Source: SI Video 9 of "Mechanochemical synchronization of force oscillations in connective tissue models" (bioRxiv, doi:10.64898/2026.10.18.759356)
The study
The authors embed spheroids of fibroblasts in 3D gels, film them, and use beads in the gel to follow how the cells deform their surroundings and what influences this.

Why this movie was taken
To compare matrices with different mechanics. Each spheroid was made from 4000 primary human breast cancer-associated fibroblasts (luminal B); no drug is mentioned. Six labelled brightfield panels: top, collagen I at 0.6, 1.2 and 2.4 mg/ml (strain-stiffening); bottom, GelMA (low) and GelMA (high), a softer and a stiffer formulation with roughly linear elasticity, and Matrigel (weaker strain-stiffening than collagen). There is no fluorescence; 4 µm beads in the gels mark matrix movement. Matrigel samples can have fluid-filled inclusions where the two gel layers meet, an artefact. The printed clock runs from 00h 00min to about 39h 52min; imaging was typically every 2 min, but the interval for each panel is not given. Recordings differ in length (24 or 48 h), and the collagen panels are black by the end. Scale bars 500 µm.

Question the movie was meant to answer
How do the spheroid and the surrounding beads move over time, and does this differ between matrices?

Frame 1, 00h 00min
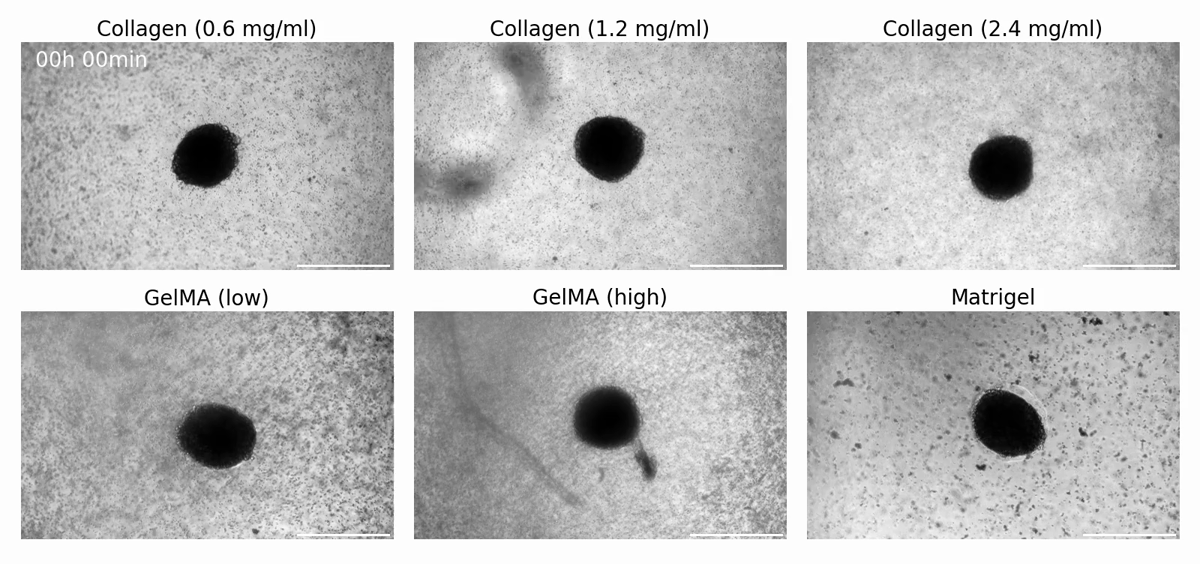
Each panel holds one spheroid of about 4000 cancer-associated fibroblasts, cells that in tumours build, pull on and remodel the surrounding matrix. Fibroblasts grip collagen and gelatin-based gels through integrins, while myosin II contracts the actin network behind those adhesions; in a spheroid, cell-cell junctions let many cells pull as one. In other work, collagen under such load stiffens and carries force far from its source, whereas in a linear gel displacement fades faster with distance (PMC7192581). Matrigel offers mainly laminin and collagen IV, a different set of ligands, so adhesion as well as mechanics could separate the panels. The beads will report pulling as inward motion, and relaxation or pushing as outward motion.

At time zero the cells are still a compact aggregate, roughly 330–370 µm across, too thick and dense to transmit light. Rounded cells bulge from the rim in 0.6 mg/ml collagen, and no spheroid has clearly sent strands of cells into its gel; a dark clump beside the stiff GelMA spheroid is joined to its rim by a faint stalk, probably debris or loose cells left from embedding. A thin curved outline just off one side of the Matrigel spheroid may be a small fluid pocket. The beads lie scattered, with no obvious halo or radial alignment around the collagen spheroids. One frame cannot show whether tension already exists, so this serves as the reference state.

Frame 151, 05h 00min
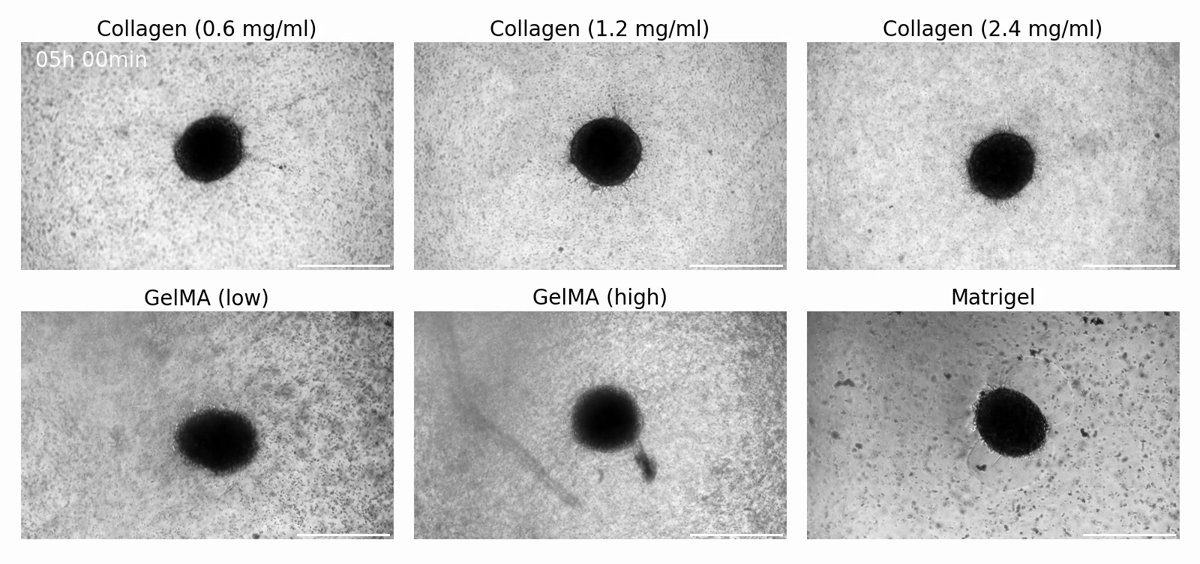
The fibroblasts grip the collagen and haul it in from the first minutes. In 0.6 mg/ml the gel converges on the spheroid from all sides, fastest at about 1 h 20 min (roughly 55 µm per hour), and a conspicuous particle travels about 155 µm inward by 5 h. In 1.2 mg/ml a particle nearly 480 µm beyond the rim comes in by about 105 µm, so the load reaches far into the gel. Pulling precedes the short radial processes present in all three collagens by 5 h. The spheroids widen slightly rather than shrink, so the pull probably comes from surface cells retracting fibres through integrins and actomyosin, not from the whole aggregate compacting. A far particle in 2.4 mg/ml moves only about 18 µm, consistent with a denser network resisting more.

The pull also starts to pulse. In 1.2 mg/ml, at about 3 h 04, 3 h 52 and 4 h 48 min, the gel springs outward by 2–3 µm on every side within minutes and is then drawn in again. Smaller recoils of 0.5–1 µm occur in 2.4 mg/ml, and the first clear one in 0.6 mg/ml comes just before 5 h. Many cells must relax and contract together to do this. Neither GelMA gel pulses; soft GelMA shifts slightly with its spheroid. In Matrigel, fluid-filled blisters swell from the rim and nudge nearby beads about 10 µm outward, so the spheroid is losing direct contact with its gel.

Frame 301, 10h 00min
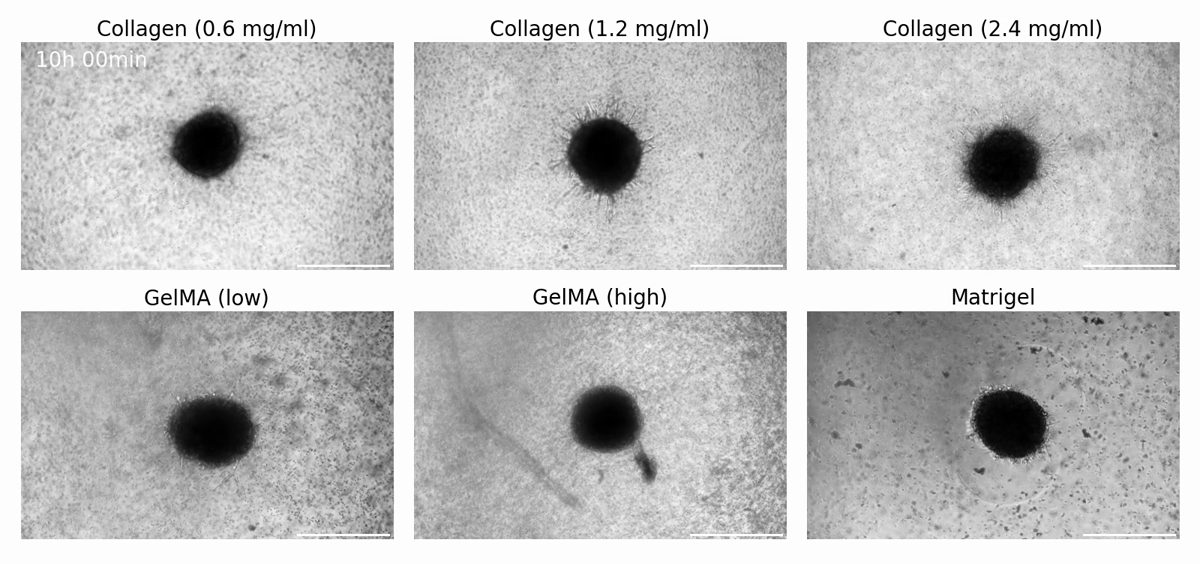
The fibroblasts in all three collagens now contract as a rhythmically beating group. About every 17–23 min the gel recoils outward within 4–8 min, then is reeled in quickly at first and more slowly before the next recoil. The recoil is roughly 3–4 µm in 0.6 and 1.2 mg/ml and about 1.5 µm in 2.4 mg/ml, and it occurs on all sides together and far into the gel. Cells around the whole spheroid therefore let go and pull again nearly in step. Similar synchronised 20-min twitches of unknown origin were reported for luminal B breast cancer spheroids in collagen (PMC7192581). Neither GelMA gel nor Matrigel shows such a rhythm.

Net pull continues but slows. In 1.2 mg/ml the distant particle comes in about 48 µm, half its earlier advance, while short spikes become a near-complete crown of radial processes, many about 100 µm long. In 0.6 mg/ml the tracked particle moves another 90 µm and still lies about 150 µm from the rim. In 2.4 mg/ml finer processes fringe the rim, and a far particle gains only about 10 µm.

Soft GelMA and its spheroid move about 50 µm together, supporting drift, though the aggregate rounds and puts small bulges on its rim. Stiff GelMA stays nearly still. In Matrigel the blisters merge into a fluid-filled inclusion reaching 410–470 µm from the spheroid's centre, pushing nearby beads roughly 15 µm outward.

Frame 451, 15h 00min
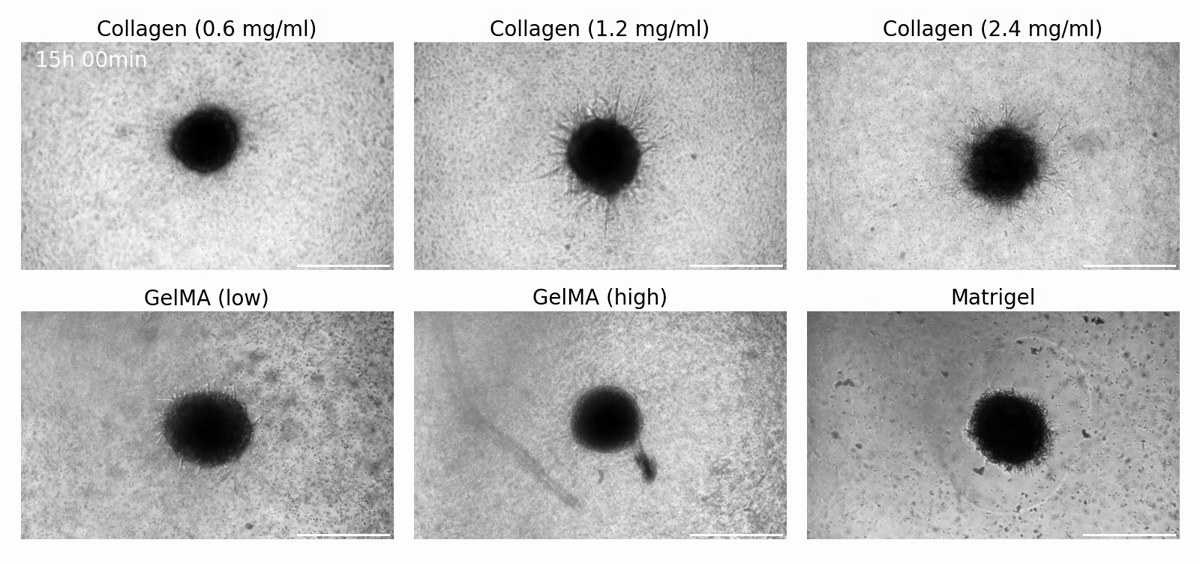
The fibroblasts in collagen keep beating and invading, while each cycle now gains less gel. Recoils of about 3–4 µm recur roughly every 25 min in 0.6 mg/ml and every 18 min in 1.2 mg/ml. In 1.2 mg/ml most of what each contraction draws in is returned by the next recoil, so the distant particle comes in about 40 µm and the gel around the spheroid as a whole only about 20 µm, clearly slower than in the first hours. The crown there lengthens, some processes reaching about 150–200 µm. In 2.4 mg/ml the gel pulses by about 2 µm every 21 min with almost no net gain, while the fringe becomes longer and denser, with fine, branching-looking processes. The cells there are thus contracting, not idle; the dense network probably offers many footholds while resisting displacement. The 0.6 mg/ml spheroid keeps only sparse processes, perhaps because slack fibres give less stable anchorage.

Fibroblasts also begin to extend short spikes into soft GelMA, though gel and spheroid still shift together, without pulses. In Matrigel, short processes fringe much of the rim from about 12 h, and the lower edge advances roughly 30 µm toward a nearly stationary particle, while the inclusion keeps widening and moves nearby beads about 20 µm outward. These cells are motile, so the lack of inward pull there more likely reflects poor coupling or contact than inactivity. Stiff GelMA is unchanged, with a smooth rim.

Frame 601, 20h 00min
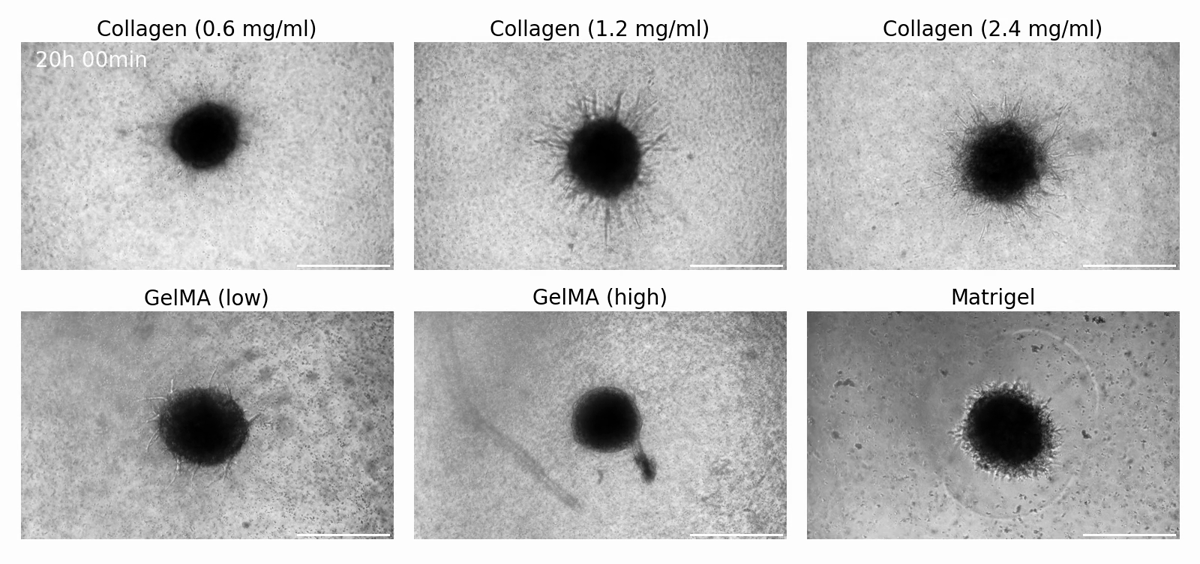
In collagen, net hauling and invasion are coming apart: the fibroblasts still extend and still pulse, but the middle gel now gains little per cycle. In 1.2 mg/ml recoils of nearly 4 µm recur about every 25 min, and the distant particle moves only about 16 µm inward, while processes persist and thicken, the longest about 250 µm. The recruited network may have stiffened, or invading cells may now anchor and pull more locally. In 0.6 mg/ml traction continues: a particle near the rim comes in by about 45 µm, with recoils of about 4 µm at a similar rhythm. One on the opposite side barely moves, but the spheroid itself shifts about 20 µm; measured relative to it, gel closes in from every side. In 2.4 mg/ml processes coarsen and the rim grows ragged; the far gel makes no net advance but still oscillates by nearly 2 µm.

Soft GelMA now carries a few long, straight, isolated processes of about 100 µm, with gel and spheroid still drifting together. Matrigel cells form a thicker fringe of refractile lobes, overrunning particles at the lower rim. The inclusion widens more slowly, moving beads around it outward by less than 10 µm, and no beating is visible, so either these cells have little grip on the gel or do not pull in concert. Stiff GelMA is unchanged.

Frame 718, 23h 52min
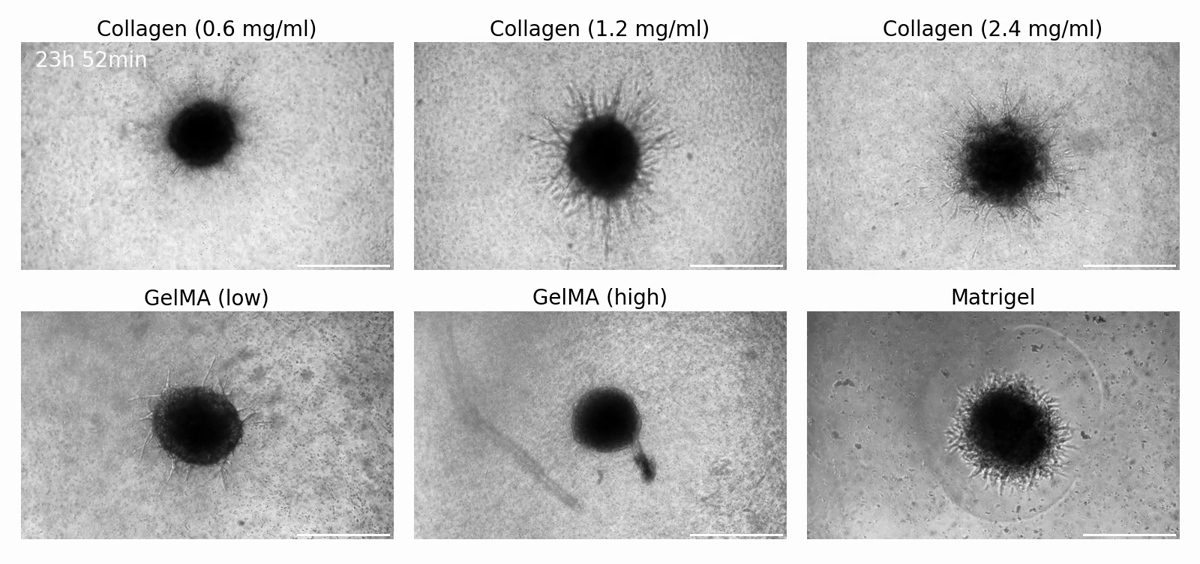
The fastest change is now in Matrigel, where fibroblasts turn a lobed rim into a dense, nearly continuous crown of tapered radial processes, many approaching 100 µm, while particles ahead of it stay almost still. Long radial extensions need something to grip, and particles within the inclusion's outline keep their places instead of drifting as they would in free fluid, so cells are probably holding on to matrix or an interface there without loading the outer gel.

In 1.2 mg/ml collagen the distant particle makes almost no net advance, although processes thicken and persist. The cells have not gone quiet: about every 25 min the gel still recoils by about 4 µm and is drawn back by a similar amount. The plateau is thus a moving balance in which contraction restores what each relaxation gives up, around a tension that may remain high. The 0.6 mg/ml gel still yields, in pulses nearly 5 µm deep about every 22 min; the particle near the rim comes in by roughly another 40 µm, and faint radial processes extend on that side and above. In 2.4 mg/ml the fringe branches more densely and blurs the rim, with pulses of about 1.5 µm and no net inward displacement.

More fibroblasts extend straight processes into soft GelMA as gel and spheroid keep drifting together. Stiff GelMA is unchanged. Neither gel shows the rhythm.

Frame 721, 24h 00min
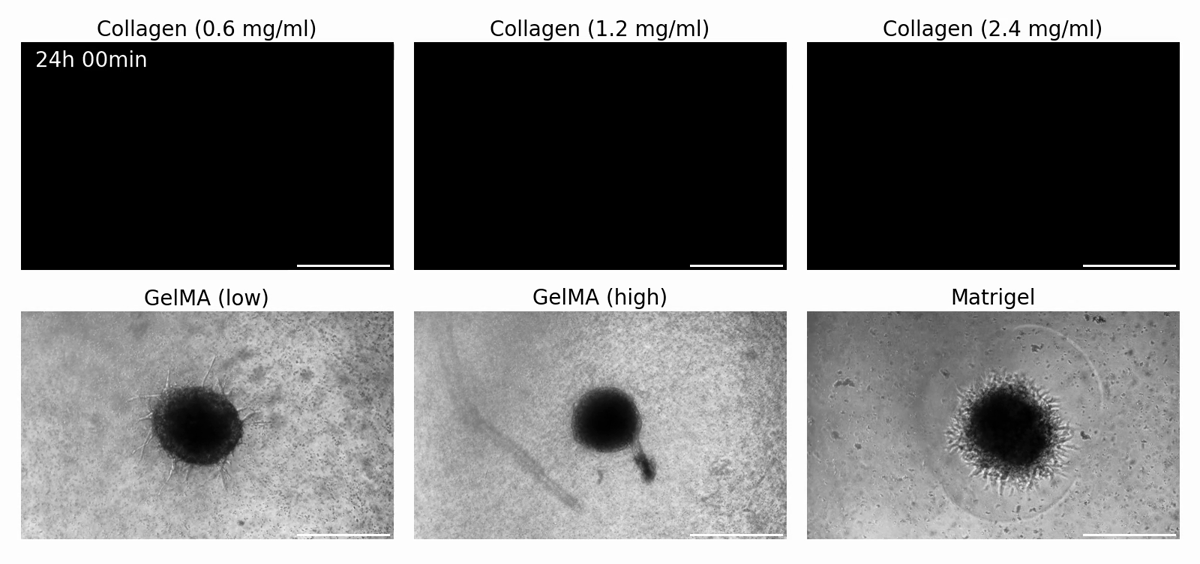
The living fibroblasts did not visibly change over these eight minutes. The collagen recordings simply end at 24 h, so the black panels say nothing about the cells or gels. In the last collagen images, at 23 h 56 min, the processes were still extended in all three concentrations. The latest partial recoils had come at about 23 h 40 min in 0.6 and 1.2 mg/ml and 23 h 48 min in 2.4 mg/ml, and the gels were no longer moving outward. The recordings therefore stop between beats, with the rhythm intact and no sign that the cells had let go for good. Whether the net plateau in 1.2 mg/ml would have lasted, and whether 0.6 mg/ml would have kept yielding, cannot be tested here.

Fibroblasts in soft GelMA keep their straight processes, the Matrigel crown holds its shape, and the stiff GelMA spheroid stays smooth. That fits protrusion that builds over hours rather than minutes. From here the movie can show only whether these slower responses catch up; direct comparison with collagen stops at 24 h.

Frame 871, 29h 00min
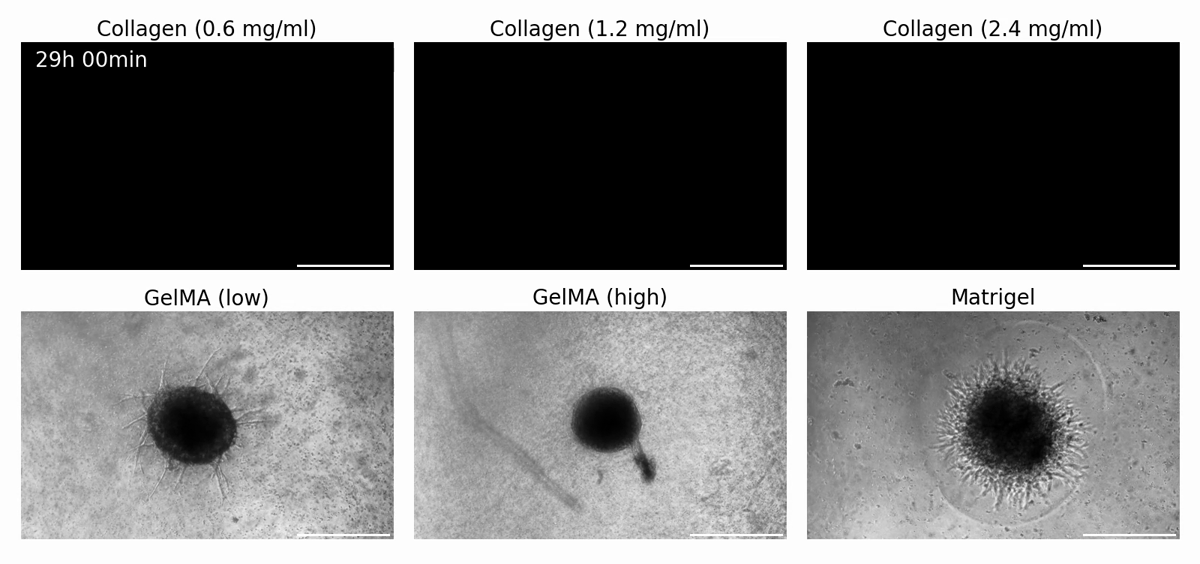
The Matrigel fibroblasts keep invading steadily. The crown advances roughly 60–100 µm on all sides in 5 h, and its processes become longer, straighter and more separated at their tips, while the inner fringe stays thick with cells. Probably, leading cells elongate and migrate outward and others follow them from the aggregate. They now also show a grip: once process tips touch a large particle beside the crown that had hardly moved, they draw it more than 60 µm inward and it disappears among the cells, and another particle just ahead of the upper tips comes in by about 25 µm. The cells can therefore pull on what lies at their tips, but the pull stays local. The inclusion boundary and the beads beyond it are not drawn inward, unlike the far gel in the early response of soft collagen, and no rhythmic recoil is seen.

Fibroblasts in soft GelMA add and lengthen a few thin processes, while spheroid and nearby gel drift together by about 30 µm. Stiff GelMA still shows no protrusion or displacement; its tight network may confine the cells, but brightfield cannot establish whether they remain viable or contractile.

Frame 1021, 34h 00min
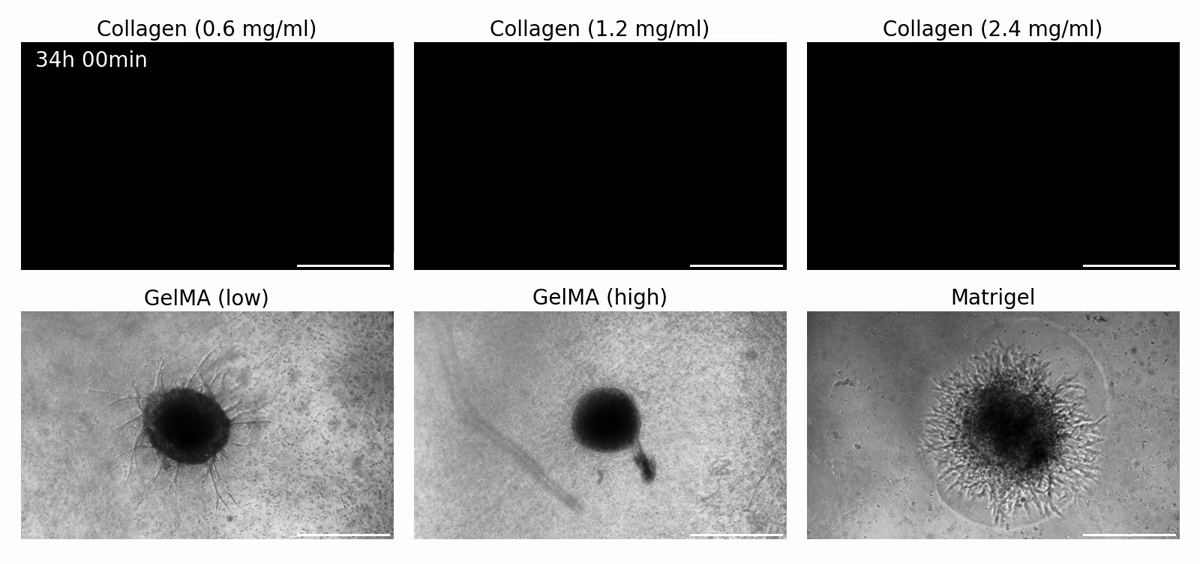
The Matrigel spheroid is now dispersing as well as sending out processes. Its crown advances roughly 30–75 µm, depending on direction, while the formerly opaque outer core becomes granular and lets more light through. Fibroblasts are probably leaving the aggregate behind the leading cells and loosening their cell-cell contacts, thinning it; flattening of the whole mass could look similar. At the lower and left sides the front reaches or nears the inclusion boundary, yet that boundary and particles beyond it hardly move. Even a broad invading front therefore puts little visible load on the outer gel, and whether cells can cross the boundary is unclear.

Fibroblasts in soft GelMA lengthen their sparse processes, several now about 150 µm or more, but the core stays compact and opaque. Most cells probably remain cohesive while a few invade. Spheroid and nearby gel shift another 30 µm or so together, again favouring drift. Stiff GelMA shows no clear protrusion or displacement.

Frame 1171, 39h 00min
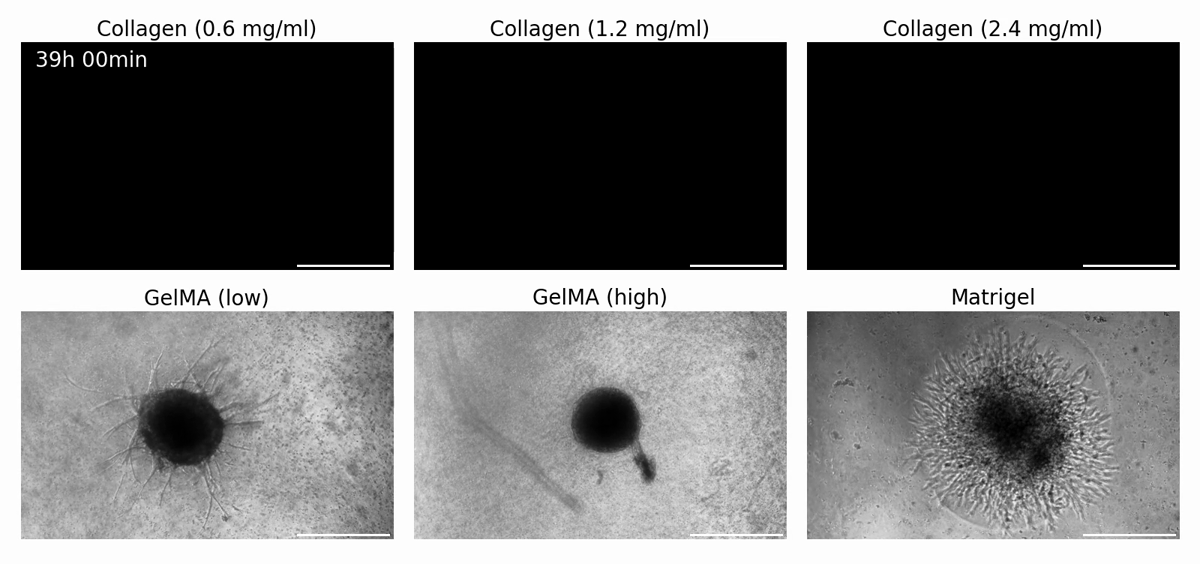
The Matrigel fibroblasts keep dispersing: the crown gains another 50–100 µm at a fairly even pace, and the dark core shrinks into irregular, more transparent remnants. An expanding front with a thinning core fits cells leaving the aggregate to follow the leaders, although flattening may contribute. On the left and right, tips now extend past the projected line of the inclusion boundary. The cells may have crossed into gel or be passing above or below it, which one focal plane cannot settle. Neither the visible stretches of boundary nor the particles beyond shift clearly, so extensive invasion still occurs without obvious far-field hauling.

In soft GelMA, fibroblasts lengthen and add slender processes, some now exceeding 200 µm, while the core stays opaque and cohesive. Leading cells probably open paths by local matrix deformation or proteolysis, neither of which is resolved here. Spheroid and nearby gel again drift together by about 25 µm. Stiff GelMA still shows no clear protrusion or displacement.

